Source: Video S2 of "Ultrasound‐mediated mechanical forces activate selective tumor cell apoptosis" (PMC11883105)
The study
The authors expose cultured tumor cells and normal cells to low-frequency ultrasound, a way of applying mechanical force, and compare how the two kinds of cell respond. They also treat tumors grown in chick embryos and mice, and patient-derived tumor organoids.

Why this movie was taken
It is part of a calcium assay run on a tumor line (MDA-MB-231, in a separate video) and on a normal line. This movie shows MCF10A, a human breast epithelial line used as the normal cells. Cells were loaded with the calcium indicator dye Cal-520 AM for 1 h (green, brighter when calcium inside the cell rises), then given fresh medium and left for 30 min before ultrasound (33 kHz in the matching figure). Single panel, fluorescence only. The printed clock runs from 00:00 to 04:30 min; 19 frames, so about 15 s apart if evenly spaced. Scale bar 50 µm. It is not stated at which frame ultrasound begins, or whether it is on throughout.

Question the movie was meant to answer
Does the calcium signal in MCF10A cells change during the recording with ultrasound treatment, and if so, when and in which cells?

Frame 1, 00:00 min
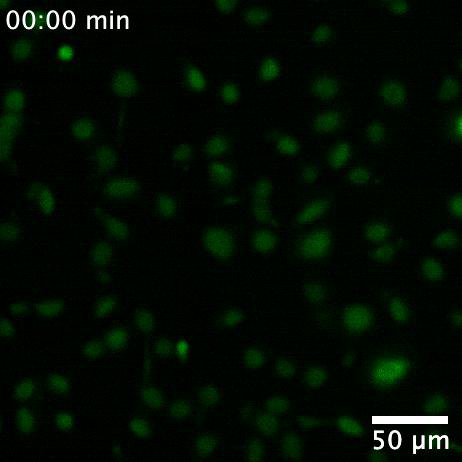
These MCF10A breast epithelial cells sit at what looks like a low resting calcium level: nearly all show weak, fairly even Cal-520 signal, and no group of neighbours is lit up together. Epithelial cells generally keep free cytosolic calcium near 100 nM, against millimolar levels outside, because pumps push it out of the cell or into the endoplasmic reticulum. That gradient makes calcium a fast signal. In other work, stretching the membrane opens channels such as Piezo1, and the entering calcium can trigger release from internal stores; neighbours can then be recruited through gap junctions or released ATP. Ultrasound tests whether a vibrating force engages this machinery in normal cells.

The dye marks mostly compact bodies about 10–20 µm across, probably the thick region around and including the nucleus, while thin spread margins would be too faint to see. A few cells trail a slender process. The cells are already uneven: one large cell and several small, round ones are brighter. Because Cal-520 is a single-wavelength dye, this could mean higher calcium, more dye or a thicker cell; the small round ones may be rounded up or unhealthy. One frame cannot separate these, so each cell's later change against its own starting level is what matters. Whether ultrasound is already on is unknown.

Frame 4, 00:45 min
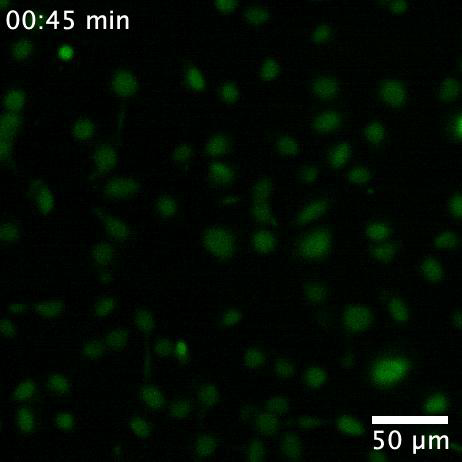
The MCF10A population stays near its resting calcium level, while scattered single cells rise or recover and nothing is shared. One centrally placed cell gives a brief calcium transient: its Cal-520 signal roughly doubles by 00:30 and is almost back to its starting level by 00:45. A fall this fast suggests that calcium entered or left the stores briefly and the pumps then cleared it, in a cell healthy enough to restore its gradient. The signal peaks on one side of the cell body, but that side is already brighter at rest, so much of the asymmetry is probably thickness or dye. The cell almost touching it barely changes, so nothing visible spreads through gap junctions or released ATP, though a quick wave could slip between frames 15 s apart.

Other cells were evidently caught mid-transient when recording began. One of a touching lower-left pair, bright at 00:00, drops by about half by 00:15, and a left-edge cell and one near the top return to baseline by 00:45. A cell beside the large bright one instead climbs to about 1.7 times its baseline. Since cells are already recovering at 00:00, some activity predates the first frame. Epithelial cells can fire without any stimulus in other work, so none of this can be credited to ultrasound. The large cell and the brightest small round one stay steady, which favours dye load, thickness or poor health over a passing calcium rise.

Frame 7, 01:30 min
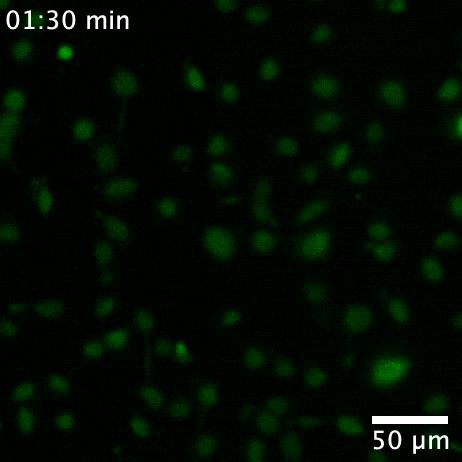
The MCF10A cells still handle calcium individually or in very small groups, with no population-wide rise. At 01:00 about five separated cells are raised to between 1.4 and 1.7 times their resting Cal-520 signal, the most so far, but they had begun rising at different times and most of the roughly 70 others stay flat. All fall back within the next 15–45 s, so clearance keeps working.

The clearest activity then moves to the touching lower-left pair. One cell nearly doubles at 01:15, when its neighbour has only begun to rise; the neighbour, whose centre is about 18 µm away, reaches twice its baseline at 01:30 as the first begins to fade. The cells keep much the same size while they brighten, which supports a calcium rise over a focus shift. This order would fit a signal passed between them, perhaps IP3 through gap junctions or released ATP triggering store release. The neighbour was also raised at 00:00, though, so it may be repeating on its own clock of about 90 s. One pair cannot rule out coincidence, and nearby cells stay near baseline, so any spread stops there.

A cell near the bright one at the field edge is also climbing by 01:30. This mix of rises and falls suggests ongoing asynchronous signalling; a strong shared response to force would more likely push many cells up together.

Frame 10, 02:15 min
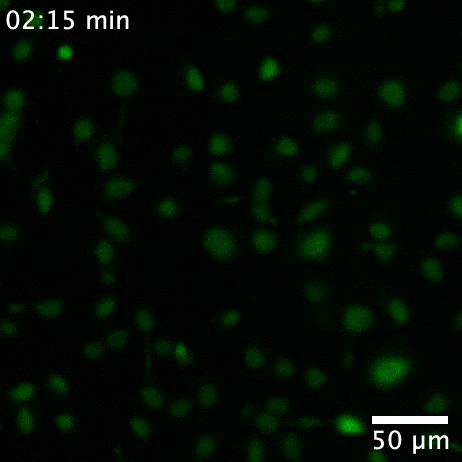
The MCF10A cells keep firing one at a time, and no wave crosses the population. The strongest rise so far is in a cell beside the scale bar: its Cal-520 signal jumps at 02:00 and reaches about 2.5 times baseline at 02:15, outlasting the central cell's brief transient at 00:30. Holding calcium up for at least 15 s probably means that store release or entry through the membrane is still outpacing the pumps. Its dim, elongated neighbour stays near baseline, so the signal is not visibly passed on. A cell near the top, about 240 µm away, climbs by 02:15; that distance, with quiet cells between, favours independent triggers. This top cell was also raised in the first 30 s, so it is firing again rather than responding for the first time.

Cells active earlier are recovering. Both members of the lower-left pair are back at baseline by 02:00. The cell near the bright edge cell was still rising at 01:30: it peaks at 01:45, at about twice its baseline, and has recovered by 02:15. Such returns show that pumps still restore resting calcium, arguing against lasting membrane damage in these cells. With ultrasound timing unknown, these events could be spontaneous or force-triggered.

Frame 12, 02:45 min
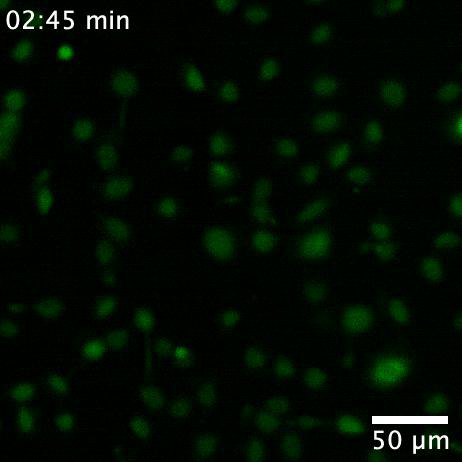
The MCF10A cells continue to signal one by one, and cells that fired before are firing again. The cell beside the scale bar, high at 02:00 and 02:15, declines through 02:30 and 02:45; the distant top cell that rose with it falls back too. Pumping into the ER and out of the cell has probably overtaken calcium supply in both, so even the longer response was transient.

The central cell that flared at 00:30 flares again at 02:30, to almost the same height, and has largely faded by 02:45, while its close partner stays nearly flat. Its Cal-520 signal is again strongest in an off-centre streak. That streak is also present at rest and the rest of the cell more than doubles too, so uneven thickness or dye explains most of it, with at most a modest extra release there.

At 02:45 the lower-left cell that fired at 01:15 fires again, 90 s later and more strongly. Its touching partner is still near baseline. A process-bearing cell about 40 µm away had already begun to rise at 02:30 and is clearly up at 02:45, so it did not wait for this pair. Repeat firing at 90–120 s fits calcium oscillation, in which the ER releases calcium, refills and releases again, better than one-off damage. Individual epithelial cells can oscillate on their own in other tissue, such as fly gut endocrine cells (PMC9450890), so ultrasound need not be the pacemaker.

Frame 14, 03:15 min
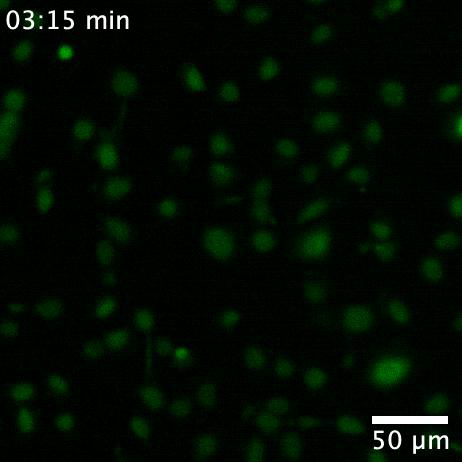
The MCF10A cells still show no shared calcium rise, but the touching lower-left pair repeats its earlier sequence. The cell that flared at 02:45 drops sharply by 03:00 and is at baseline by 03:15, as its pumps and the ER probably remove calcium. Its adjoining neighbour doubles at 03:00 and is still raised at 03:15. The same two cells fired in the same order, one frame apart, at 01:15 and 01:30, so each has now repeated after about 90 s with the lag preserved. Such an offset would fit weak coupling through released ATP or IP3 in gap junctions, or two independent oscillators that happen to share a period. The nearby process-bearing cell also peaks at 03:00, at about twice its baseline, before fading. It did nothing comparable during the pair's earlier round, so including it in a cell-to-cell chain is doubtful.

Separately, an upper-left cell climbs at 03:00 and doubles its baseline at 03:15, suggesting calcium supply still exceeds removal. It had smaller rises at 01:00 and 02:15, so it too is firing repeatedly. A slender process from the cell above reaches toward it, but that cell stays flat. Local, staggered activity still doesn't identify ultrasound as the trigger.

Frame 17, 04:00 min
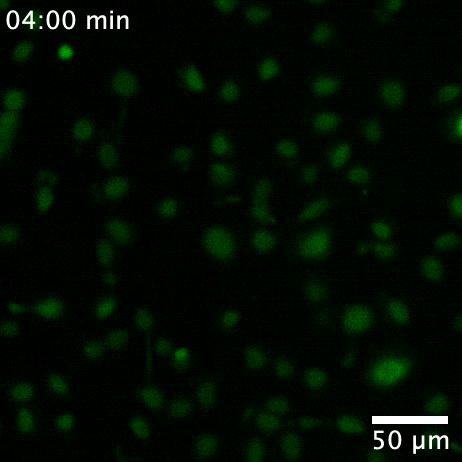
The MCF10A population still shows no shared calcium rise, and at 03:30 it is about as quiet as it has been. The upper-left cell that was still climbing at 03:15 drops sharply by 03:30 and stays low, so its pumps and ER overtook supply within about 15 s. The second cell of the lower-left pair also falls by 03:30, so that possible exchange has ended without recruiting a wider group.

Two other sites then rise. The lower cell of an elongated, touching central pair reaches about 1.6 times baseline at 03:45 and recovers by 04:00, while its upper partner stays near its own baseline. The left-edge cell brightens at 03:45 and is higher still at 04:00; it was also raised at 00:15–00:30, so this is a return to activity, not a new responder. A small body about 20 µm away, joined to it by a faint bridge, brightens only at 04:00, to about 1.5 times its baseline. Calcium or IP3 may be spreading along a process, within one cell or into a coupled neighbour. Calcium waves in other cells usually cover 20 µm in seconds, so this lag suggests slow or delayed spread, or coincidence. The small body showed no matching rise during the left-edge cell's earlier activity, which weakens the case for a reliable connection. Most cells stay near baseline, which still fits sporadic signalling and cannot identify ultrasound as the trigger.

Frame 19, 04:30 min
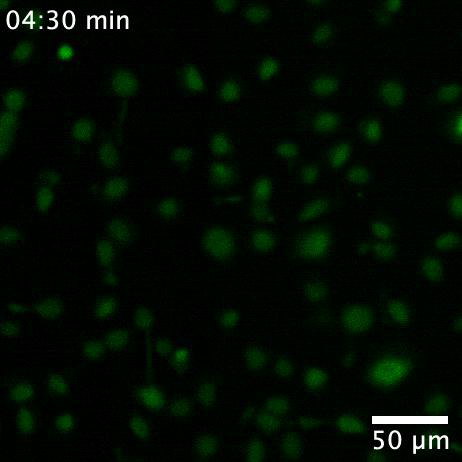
The MCF10A cells end the recording as they began: individual cells fire and recover, and the population never rises together. In the touching lower-left pair, the cell that fired at 01:15 and 02:45 flares a third time at 04:15, keeping its 90 s interval, and is falling toward baseline by 04:30. Its partner, which followed one frame later in both earlier rounds, brightens only slightly by 04:30, so the link between them is not dependable, or its rise is late and cut off. The left-edge cell and the small body beside it also dim, ending their possible exchange.

Four separated cells are higher by 04:30: the lower process-linked cell, one at upper right, one left of the large bright cell, and the upper member of the elongated central pair. The first three were also raised together near 01:00 and the fourth rose at 00:15 and 02:00, so these too are repeat events. That pair's lower cell had faded before the upper one rose, but the upper one's earlier rises had no such lead-in, so a handoff through IP3 or ATP is not needed to explain it.

Across 4.5 min, repeated transients start at different times in scattered cells, with no visible sustained overload. That suggests calcium oscillation with intact clearance and no strong collective response to ultrasound. Without its onset or an untreated control, weak force-triggering or pacing of single cells remains possible.

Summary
MCF10A cells hold cytosolic calcium low by pumping it out or into the ER, so brief entry or store release produces a transient. Cal-520 reports this best as change within each cell, since brightness also depends on dye load and thickness. At 00:00 most cells are dim, though a few are already raised and recovering, and the population never rises together.

Instead, about 20 of 70 cells exceed 1.4 times their own baseline at some point, staggered in time, and about 9 do so more than once. A central cell fires at 00:30 and 02:30. One of a touching lower-left pair fires at 01:15, 02:45 and 04:15; its neighbour is raised at 00:00 and peaks at 01:30 and 03:00. An upper-left cell rises at 01:00, 02:15 and 03:15, and a left-edge cell at 00:15–00:30 and 03:45–04:00. A cell beside the scale bar gives the longest clear response, from 02:00 to 02:45. Most transients fade within 15–45 s, so clearance is probably intact; the recovery of cells raised at 04:30 is not recorded. Cells followed through their transients keep roughly their size, which favours calcium over focus. The large bright cell stays steady throughout, which favours dye load, thickness or poor health over a response.

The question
Yes, in single cells, but the movie answers the question only partly. Calcium signal changes in scattered cells throughout, and cells already recovering at 00:00 show that activity began before the first frame. No more than about 5 cells are strongly raised (above 1.5 times baseline) in any frame, and their timing is no more synchronous than expected by chance.

The companion tumour-line recording (MDA-MB-231) shows what a collective response looks like in this assay. From 03:30 a rise enters from one side and crosses much of the field by 04:15, with about 30% of sampled cell positions strongly raised at 04:00. MCF10A shows nothing like it at that or any other time. This supports a weaker collective response in the normal cells, if ultrasound was on in both and timed alike. Earlier work on low-frequency ultrasound reports calcium entry through Piezo1 in tumour cells and little microtubule damage in MCF10A (PMC8459596). The tumour rise travels, so cell-to-cell spread could contribute, and the MCF10A cells are sparser, which could also limit spread. The movie cannot say whether ultrasound caused or paced any MCF10A transient, because its onset is unknown and neither recording is an untreated control. Sampling at about 15 s could miss faster events.

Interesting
1. Several cells fire repeatedly, and one keeps a 90 s interval over three firings. This fits calcium oscillation by ER release and refilling, and could be spontaneous. Confidence is high that firing repeats, low for the cause. Test with longer recordings before, during and after ultrasound, calcium-free medium and store depletion with thapsigargin.

2. The lower-left pair fires in the same order, one frame apart, at 01:15–01:30 and 02:45–03:00, but the second cell is only slightly raised by 04:30. This could be exchange through gap junctions or ATP; ATP carries calcium waves in other human epithelial lines (PMC2857883). Confidence is low, since active neighbours across the field are not coordinated beyond chance, and two oscillators with one period would look alike. Test with faster imaging, gap-junction block, or apyrase to destroy ATP.

3. The left-edge cell rises at 03:45, but the small body about 20 µm away, at the end of a faint bridge, brightens only at 04:00. Signal may travel slowly along a process, but the small body showed no matching rise at the cell's earlier activity. Confidence is low. Test with a membrane marker, z-stacks, and local calcium or IP3 uncaging in one cell.

